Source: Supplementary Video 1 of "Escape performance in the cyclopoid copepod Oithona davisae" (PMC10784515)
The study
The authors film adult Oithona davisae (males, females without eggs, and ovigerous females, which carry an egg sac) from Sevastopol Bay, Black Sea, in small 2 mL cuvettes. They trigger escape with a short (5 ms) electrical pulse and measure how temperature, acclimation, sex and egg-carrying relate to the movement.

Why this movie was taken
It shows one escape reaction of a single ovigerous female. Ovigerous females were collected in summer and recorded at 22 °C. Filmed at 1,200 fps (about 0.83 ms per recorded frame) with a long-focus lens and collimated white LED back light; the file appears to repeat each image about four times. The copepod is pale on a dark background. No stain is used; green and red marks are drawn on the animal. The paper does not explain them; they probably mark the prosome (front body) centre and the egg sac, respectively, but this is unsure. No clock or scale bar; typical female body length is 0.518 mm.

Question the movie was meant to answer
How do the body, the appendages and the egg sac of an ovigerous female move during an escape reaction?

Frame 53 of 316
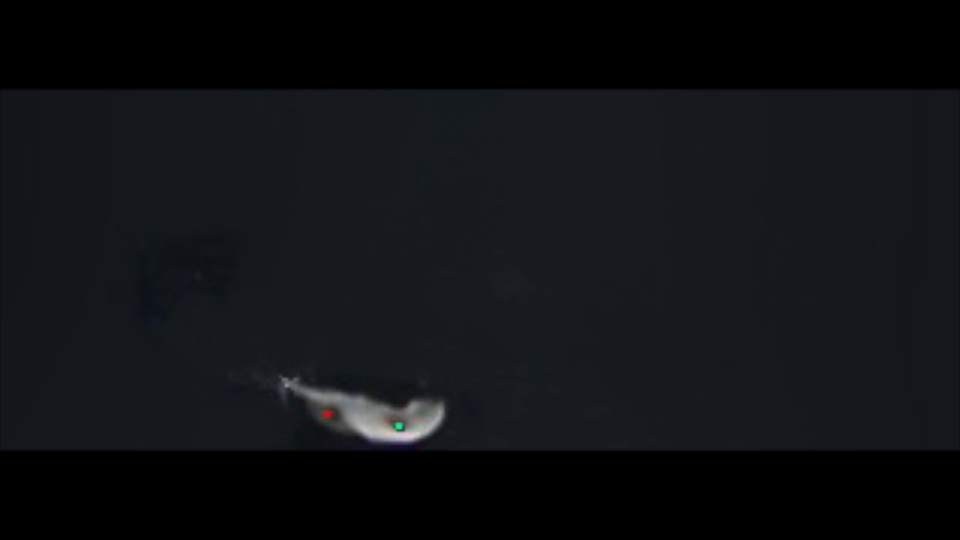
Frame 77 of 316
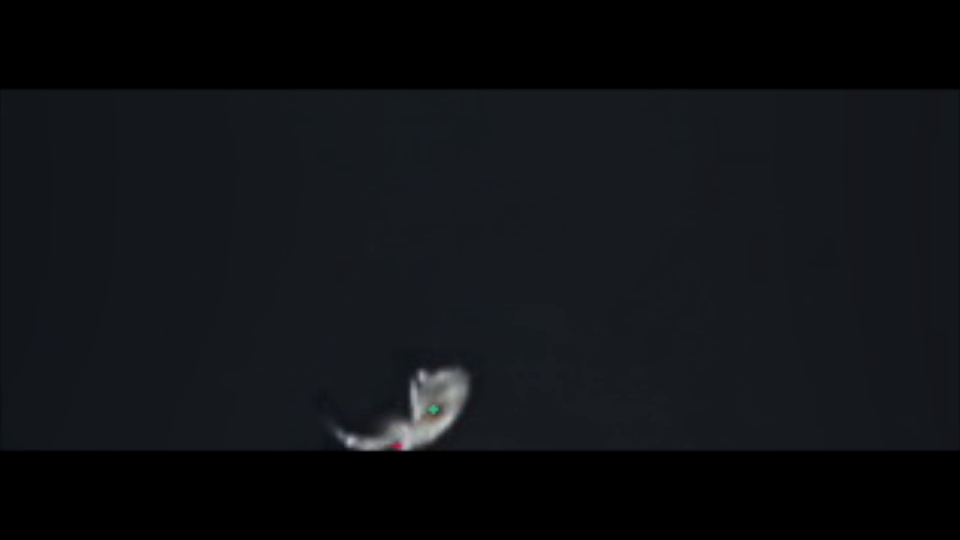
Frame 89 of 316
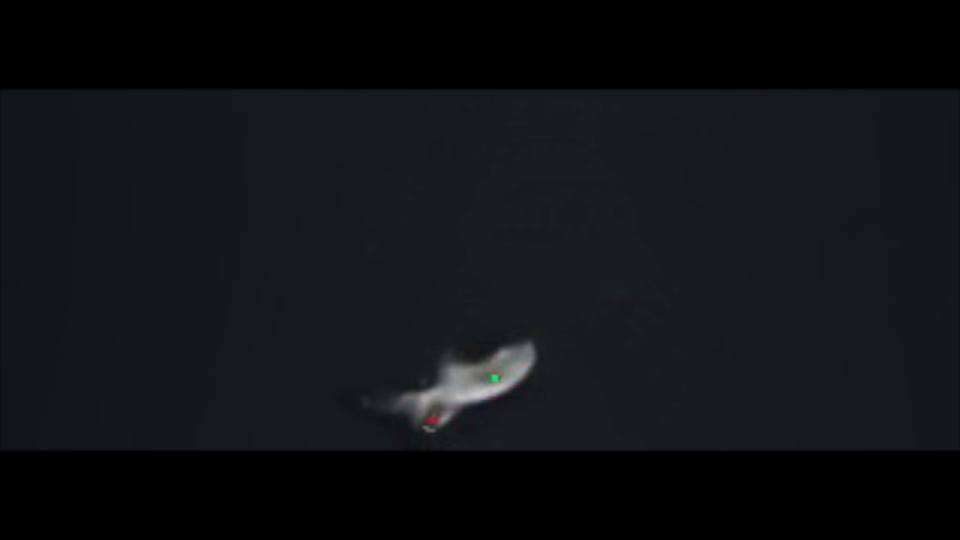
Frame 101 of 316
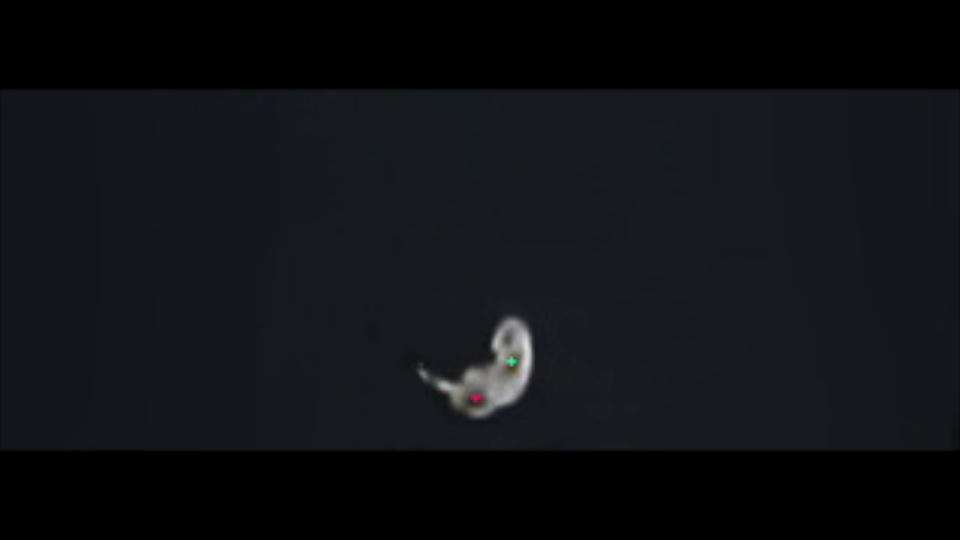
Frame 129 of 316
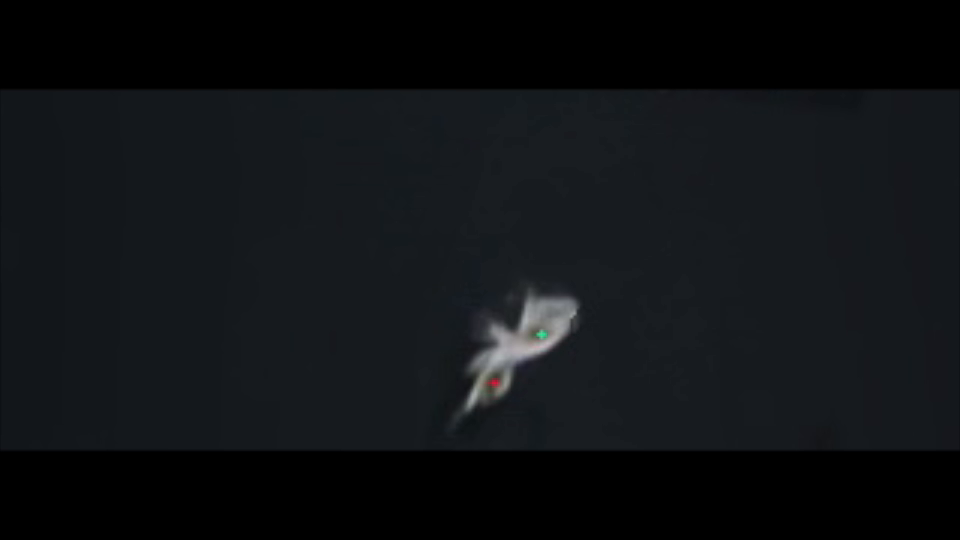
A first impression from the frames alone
The ventral jackknife starts before the legs recover, in every reset. Frames: in the resets at about 53-63, 99-107, 143-153, 188-197, 241-250 and 286-295, the head end pitches up and the urosome swings toward the leg side while the legs still thicken the rear body. The leg bundle lifts clear only afterward. The first reset, near frames 9-27, appears to follow the same order. Inference: reaction from the recovering legs can deepen the fold but cannot start it. Trunk flexor activity, momentum of the rear body, or a brood that keeps coming forward remain as starters. The background gives the fold no separate role.

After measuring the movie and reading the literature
Copepod tail folds forward before legs reset
Between the kicks of one escape, a tiny egg-carrying copepod starts bending its rear body towards its belly before its swimming legs visibly swing forward again, an order that the source paper already states and describes as a movement of the animal's abdomen.

What cannot be settled comes first: nothing in this movie separates muscle from passive bending, and the one available test, fold start against speed, was mostly inconclusive.

Between kicks this ovigerous Oithona davisae bends sharply between front and rear body, belly inward. The first reader said that the bend starts before the legs return, that leg recoil cannot start it, and that the background gives the fold no separate role. The order holds; the last statement does not hold for the paper.

The file has 79 real images, each shown four times, so timing is good to about 0.8 ms. I followed the fold with the drawn marks and the head end and viewed every distinct image enlarged. In 6 of 6 measured resets the fold begins 2-5 samples before the leg bundle stands clear, with 60-98% of it already done. Scoring was by eye. If leg clearing is placed one sample late, the order holds in 5 of 6; frames 233-241 are then undecided. The opening reset was not measured. Trailing legs merge with the body, so a hidden pair could start earlier. The exact start of the fold shifts with threshold in blurred frames.

In 2 of 6 resets (frames 49 and 137) the fold is clearly rising while a front spike, read as a leg in its power stroke, is still visible; the other four do not show this clearly.

Cause is inferred. In the fourth jump the fold starts before speed falls at every threshold, but in J2, J5 and J6 it starts as speed falls, in J3 and J7 it depends on threshold, and most of the folding in all six happens during slowing. Head and sac line turn clearly in opposite senses at onset in only two resets. An active ventral sweep remains the best reading, about 0.7, because of leg timing, the fold held at low speed in the third jump, and a female without a visible sac folding in Fig. 1a. Deceleration stays open at about 0.2.

The source paper already reports this: the abdomen begins its ventral return before the legs finish their power strokes, and strikes ventrally in recovery, rotating the body. Fig. 1a shows the order and Fig. 3 names the folded pose as the end of the preparatory phase. Fig. 2 and Fig. S1 carry no joint timing.

No closer open paper was found; the key adult kinematics paper was unreadable. Only the per-jump share is left as new, from one animal. Verdict: real, already reported, low interest.

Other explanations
1. Deceleration: momentum of the rear body starts the fold. FOR: starts as speed falls in 3 of 6 (J2, J5, J6), and most folding occurs during slowing in 6 of 6. AGAINST: J4 starts before speed falls at every threshold; J3 and J7 do so only at some thresholds; J3 holds the fold at low speed. Not excluded as starter in most resets; about 0.2.
2. Brood carried forward. FOR: a sac is attached and swings. AGAINST: a female with no visible sac in Fig. 1a folds to about a right angle by eye. No egg-free movie to measure; about 0.03.
3. Recoil from recovering legs. FOR: a leg pair hidden in the trailing bundle could start unseen, and J6 is unresolved at one sample. AGAINST: order in 5 of 6. About 0.05.
4. Artefact. FOR: angle start depends on threshold at blurred frames. AGAINST: repeats removed; the bend is visible in the outline in each reset. Roll could change angle size but hardly the order in repeated cycles. About 0.02.

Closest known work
Nearest: PMC10784515 (opened): same animal and movie, same order in words and in Fig. 1a. Left as new: only per-jump timing and share of the fold, from one animal.
PMC3480368 (opened): O. davisae nauplii, strokes of three pairs of cephalic appendages; passages read report no trunk fold.
PMC10303694 (opened): mantis shrimp; cites copepods for metachronal power and near-synchronous recovery; passages read describe no body fold.
PMC2988260 (Kiorboe et al. 2010, adult copepod escape kinematics): not in the open collection, so not tested. Other adult O. davisae work by Svetlichny cited in the source was not found in searches.

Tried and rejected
Automatic tail-tip angle jumped to head or legs when folded: dropped. Notch depth also rises in power strokes and fails at high threshold: used only as weak support. Individual trailing leg angles could not be digitised. Speed timing was run to reject deceleration and did not: clear in 1 of 6 only. Front-leg check supports an earlier start clearly in 2 of 6 only. No passive two-body model: mass and drag are not given.

